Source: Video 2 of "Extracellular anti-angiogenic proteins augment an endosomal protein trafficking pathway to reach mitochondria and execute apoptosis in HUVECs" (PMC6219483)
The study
The authors use live and super-resolution fluorescence microscopy, purified organelles and biochemistry in human umbilical vein endothelial cells (HUVECs) to ask how proteins taken up from outside the cell, such as angiostatin and isthmin, get to mitochondria, and whether endosomes have any part in it.

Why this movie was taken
It belongs to the basic description of late endosomes and mitochondria in living cells; no protein treatment is mentioned for it. Late endosomes carry Rab7-GFP (green). The plasma membrane was labelled with the lipid dye R18 (red), which does not cross membranes by itself, and imaging began immediately afterwards. Mitochondria are labelled with a far-red MitoTracker, apparently shown in blue (the colour is inferred from the frames). Overlapping labels give mixed colours or white. Single panel, spinning-disk confocal time-lapse at 37 °C, 14 frames, one every 15 s; printed clock in min:s, 00:00 to 03:15. The scale bar is unlabelled, probably 1 µm as in the matching figure.

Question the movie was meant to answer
How do a late endosome and its membrane dye behave over time relative to nearby mitochondria?

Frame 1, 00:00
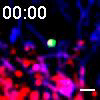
Endothelial cells constantly internalise plasma membrane. Early endosomes exchange Rab5 for Rab7 as they mature, and Rab7 then recruits effectors that drive motor transport, tethering and fusion, usually with lysosomes. Late endosomes also touch mitochondria, and in other cells such contacts can pass on lipid, iron or signals. R18 anchors by its acyl chain and can travel inward on endocytosed membrane, but work mainly in yeast shows that flippases and lipid-transfer proteins can also carry it inward without vesicles (PMC12967523). R18 on a mitochondrion therefore need not have come by endosome. The test is whether a Rab7 endosome carrying it meets a mitochondrion, and whether membrane dye stays with the endosome or moves across.

At the outset, one compact Rab7-positive endosome, about 0.6 µm wide if the bar is 1 µm, lies at the end of a faint mitochondrial thread, near enough for contact but below what this resolution can prove. R18 and MitoTracker both coincide with Rab7, most strongly on its thread-facing side, where MitoTracker is brighter than in the thread itself. The endosome may already cap a mitochondrial tip, hold mitochondrial material, or simply overlie it. Elsewhere R18 marks many Rab7-negative puncta, probably earlier endocytic carriers or surface patches, and overlaps strongly with some mitochondria while the thinner ones have little. That overlap already exists, so it cannot be credited to this endosome; stacked membranes or spectral bleed-through could contribute.

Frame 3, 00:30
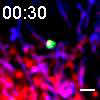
The Rab7 endosome stays almost in place beside the mitochondrial thread, moving only about 0.1 µm in 30 s if the bar is 1 µm. Motor-driven endosomes in other cells make long runs at 1–2 µm/s (PMC3167862), so this one is probably tethered or paused between runs. Its outline changes slightly, its Rab7 is not reduced, and R18 and MitoTracker remain strongest on the side facing the thread. This is the arrangement seen at the start, so it reflects an apposition already in place rather than a new merger, and it does not prove fusion.

The adjacent thread, with little R18 at the start, now carries a faint R18 signal. The dye is broader than the mitochondrion and strongest slightly to one flank, so part of it probably belongs to a MitoTracker-negative membrane alongside, such as endoplasmic reticulum or an endocytic tubule. The endosome cannot be named as its source: thin mitochondria far from any visible Rab7 endosome also gain R18, and the endosome shows no clear loss. R18 may be spreading more widely, through other carriers or by exchange between membranes.

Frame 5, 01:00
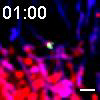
The Rab7 endosome stays docked at the end of the mitochondrial thread but loses Rab7. By 00:45 R18 and MitoTracker coincide with Rab7 over most of the body, and by 01:00 a smaller, notched Rab7 body is left, about 0.45 µm across if the bar is 1 µm, with roughly half its starting Rab7 signal. The R18-rich area at the site has not shrunk, so simple defocus is a poor explanation. Rab7 may be coming off the membrane, Rab7-rich membrane may have left, or GFP may have bleached. In other cells, mitochondrial Fis1 recruits the Rab7 GAP TBC1D15 to such contacts, where Rab7 GTP hydrolysis promotes untethering (PMC7985376). The overlap could still mean closer stacking rather than shared membrane.

R18 is now clear just where the thread meets the endosome and fainter along the thread. The wider R18 gain in thin mitochondria noted at 00:30 has partly receded, so much of it was probably fluctuation. In the R18-rich region, the large mitochondrial cluster carries more R18 with no Rab7 endosome visible there, so other routes or stacked membranes must account for that signal.

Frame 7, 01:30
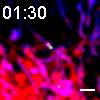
The Rab7 endosome changes shape at the mitochondrion without leaving it, and Rab7 keeps falling. It rounds up at 01:15 with Rab7 still only about 60% of the start, so the notch was transient but the loss was not. By 01:30 it is a narrow body in line with the thread, about 0.6 µm long if the bar is 1 µm, holding about a quarter of its first Rab7 signal. R18 and MitoTracker remain strong throughout it, with less Rab7 at the thread-facing end than at the far end. Rab7 may be leaving from the contact side as the endosome flattens or tubulates along the mitochondrion. Tilting or defocus alone should also have dimmed R18; GFP bleaching remains possible, and fusion is not shown.

The thread also becomes more nearly continuous, through the endosome, with the mitochondrial junction beyond it, where a clear gap lay at 00:00. It may have extended or joined, or come better into focus.

The thread now carries R18 well away from the endosome, as transfer would predict. However, R18 peaks across the field in this frame, including on mitochondria far from any visible Rab7 endosome, and much of the signal beside the thread lies on a MitoTracker-negative membrane along one flank. General dye spread could explain it. A pale speck on the large mitochondrial cluster could be a small Rab7 vesicle, but it appears in only one frame.

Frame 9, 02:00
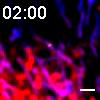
The endosome loses most of its remaining Rab7 while staying at the mitochondrial thread. At 01:45 it is still elongated, with an uneven far end and about 16% of its starting Rab7. By 02:00 only a Rab7 spot about 0.3 µm across remains (if the bar is 1 µm), near the resolution limit, with about 6%. A bright R18 focus persists at the same place, smaller than before but nearly as intense, and overlaps MitoTracker. Rab7 has thus declined far more than the dye over two minutes, which fits Rab7 leaving the membrane, or Rab7-rich membrane budding away, better than a general loss of focus. No departing vesicle is seen, and with no second Rab7 body here GFP bleaching cannot be excluded.

The spot lies between the thread and the R18-bearing mitochondria beyond it, in line with both and with MitoTracker linking them, so the endosome may bridge two segments or lie over one continuous mitochondrion.

R18 persists along the thread while fading from several mitochondria farther away. This fits local supply better than uniform spread, but the thread borders the R18-rich region and shows no clear gain as Rab7 falls. The pale speck seen at 01:30 is gone by 01:45, giving no support for a second stable Rab7 contact.

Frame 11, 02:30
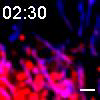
The last of the Rab7 endosome disappears from the mitochondrion after a small, brief recovery. At 02:15 it is elongated along the thread again, but with only about 14% of its first Rab7 signal, so the long decline is not undone. By 02:30 no Rab7 body remains there or nearby, and the bright R18 focus vanishes in the same 15 s, its peak falling by about half. Loss of Rab7 alone would have left that R18-rich body in place. The remnant was therefore probably carried off or out of the plane, or its membrane collapsed or spread; fusion is one possible cause but is not shown. The thread itself stays in focus, making a general focus shift less likely.

The thread now runs unbroken through the former docking site, favouring one continuous mitochondrion over the bridge I suggested. It keeps modest R18, with no lasting R18-rich patch where the endosome sat. Its upper part does not brighten when the R18 focus goes; a brighter patch does appear at its lower end, more than 1 µm away, but its source is unresolved. Retained dye is compatible with transfer, but no delivery along the thread is demonstrated.

Elsewhere, an elongated R18-rich, Rab7-negative body appears to separate from the crowded membranes, and a round punctum then lies beside an R18-poor mitochondrion, probably a moving endocytic carrier. That mitochondrion gains no clear R18.

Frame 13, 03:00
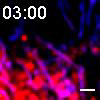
The Rab7 endosome does not return, so its absence has now lasted at least 30 s, longer than the earlier shape fluctuations. The thread is still visible, which argues against simple defocus. R18 stays modest along the thread, and the R18-richer stretch at its lower end at 02:30 fades by 03:00. Dye may have spread along the membrane, or an overlying carrier may have left; either way, no lasting deposit is resolved.

That end of the thread now appears joined to the neighbouring R18-bearing mitochondrion, faintly at 02:45 and slightly more clearly by 03:00. A somewhat weaker link was already visible at 02:00, before the endosome vanished, so an existing thin connection moving in and out of focus is more likely than a new fusion. Shared membrane would offer R18 another source besides the endosome.

A Rab7-negative R18 punctum, if the same one throughout, travels about 1.3 µm in 30 s (bar 1 µm) to the tip of a thin mitochondrion, probably by intermittent transport. The other punctum stays beside its R18-poor mitochondrion, which still gains no clear dye, so proximity alone does not ensure detectable transfer.

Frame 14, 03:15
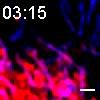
The Rab7 endosome remains absent, now for at least 45 s. The lower part of the thread nevertheless becomes richer in R18 again, with no visible Rab7 body. R18 in the crowded region also rises a little in this frame, so part of the change is general; a Rab7-negative carrier overlying the thread, or dye moving within membrane, could supply the rest. The fall and return fit a fixed deposit poorly. The link to the neighbouring mitochondrion is fainter again, as expected of a thin connection near the edge of focus rather than a completed fusion.

Both R18 carriers have left their mitochondria. The one beside the R18-poor mitochondrion may be the weak signal about 1.4 µm away (bar 1 µm), partly hidden by the clock, but one frame cannot establish identity. That mitochondrion still shows no clear R18. The other mitochondrial tip keeps only modest signal.

Overall, the movie shows prolonged apposition of a Rab7 endosome and a mitochondrion, a gradual loss of Rab7 while the R18 focus persists, and then loss of that focus together with the last Rab7. It is compatible with membrane transfer but does not establish transfer or fusion.

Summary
Endothelial cells carry internalised plasma membrane inward on endosomes. Rab7 marks late endosomes and recruits their transport, tethering and fusion machinery; R18 follows surface lipid, though it can also move between membranes without vesicles (PMC12967523). At 00:00, one Rab7 endosome, already overlapping R18 and MitoTracker mainly on its mitochondrion-facing side, lay within contact range of a thin mitochondrion. It stayed there for at least 2 min 15 s, far longer than a passing motor-driven encounter would last, so it was probably tethered or paused; mitochondria–lysosome contacts in human neurons average about 88 s (PMC7985376). Its Rab7 then fell: about half was left at 01:00, a quarter at 01:30 and 6% at 02:00, with a small rebound to 14% at 02:15. The body rounded up at 01:15 and was elongated along the mitochondrion by 01:30. A bright R18 focus outlasted most of the Rab7, then vanished with the remnant by 02:30. The mitochondrion stayed visible through the docking site, which argues against general defocus. R18 along it, scarce at first, rose by 01:30, when R18 peaked across the whole field, and stayed modestly raised to 03:15.

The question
The movie answers the question partly. It shows clearly that an R18-bearing late endosome can stay closely apposed to a mitochondrion for minutes, change shape there, lose Rab7 gradually and then disappear (00:00, 01:00, 02:00, 02:30). The mitochondrion keeps some R18 to 03:15 while several distant thin mitochondria return to near their starting level, which fits local supply from endosomal membrane, even fusion. It is weak evidence: the mitochondrion borders the R18-rich region, some of its R18 lies on a MitoTracker-negative membrane along one flank, and mitochondria without a visible Rab7 endosome also gained dye. When the R18 focus vanished, the upper thread did not brighten; the patch at its lower end was brief and of unresolved source. Departure, GFP bleaching, overlying carriers and dye exchange remain possible. One endosome at this resolution cannot distinguish contact from merged membranes.

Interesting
1. Rab7 is lost before R18: by 02:00 Rab7 is down to 6% while the R18 focus remains, and at 01:30 Rab7 is lowest at the mitochondrion-facing end. Contact may remove Rab7, perhaps through Fis1–TBC1D15, before the endosome is released. The order is fairly certain, the cause is not, as bleaching lacks a control here. Deplete TBC1D15, image a Rab7 endosome away from mitochondria alongside, and add LAMP1 and a luminal cargo to follow the body after Rab7 leaves.

2. Mitochondria differ in R18: those in the crowded region are rich at 00:00, while thin outlying ones stay poor apart from a transient rise peaking at 01:30. Access to endocytic membrane may differ between regions. The difference is moderately certain, its cause is not; stacking and bleed-through could contribute. Use single-label controls, super-resolution, and endocytosis blocked by cold or dynamin inhibition.

3. The mitochondrion appears to end near the endosome at first, but from 01:30 runs through the docking site toward a neighbouring junction, and by 02:30 is unbroken there. The contact may mark a place of mitochondrial extension or joining. Low confidence, since it may have come into focus. Photoactivate a matrix marker on one side and image in three dimensions, comparing sites with and without endosomes.

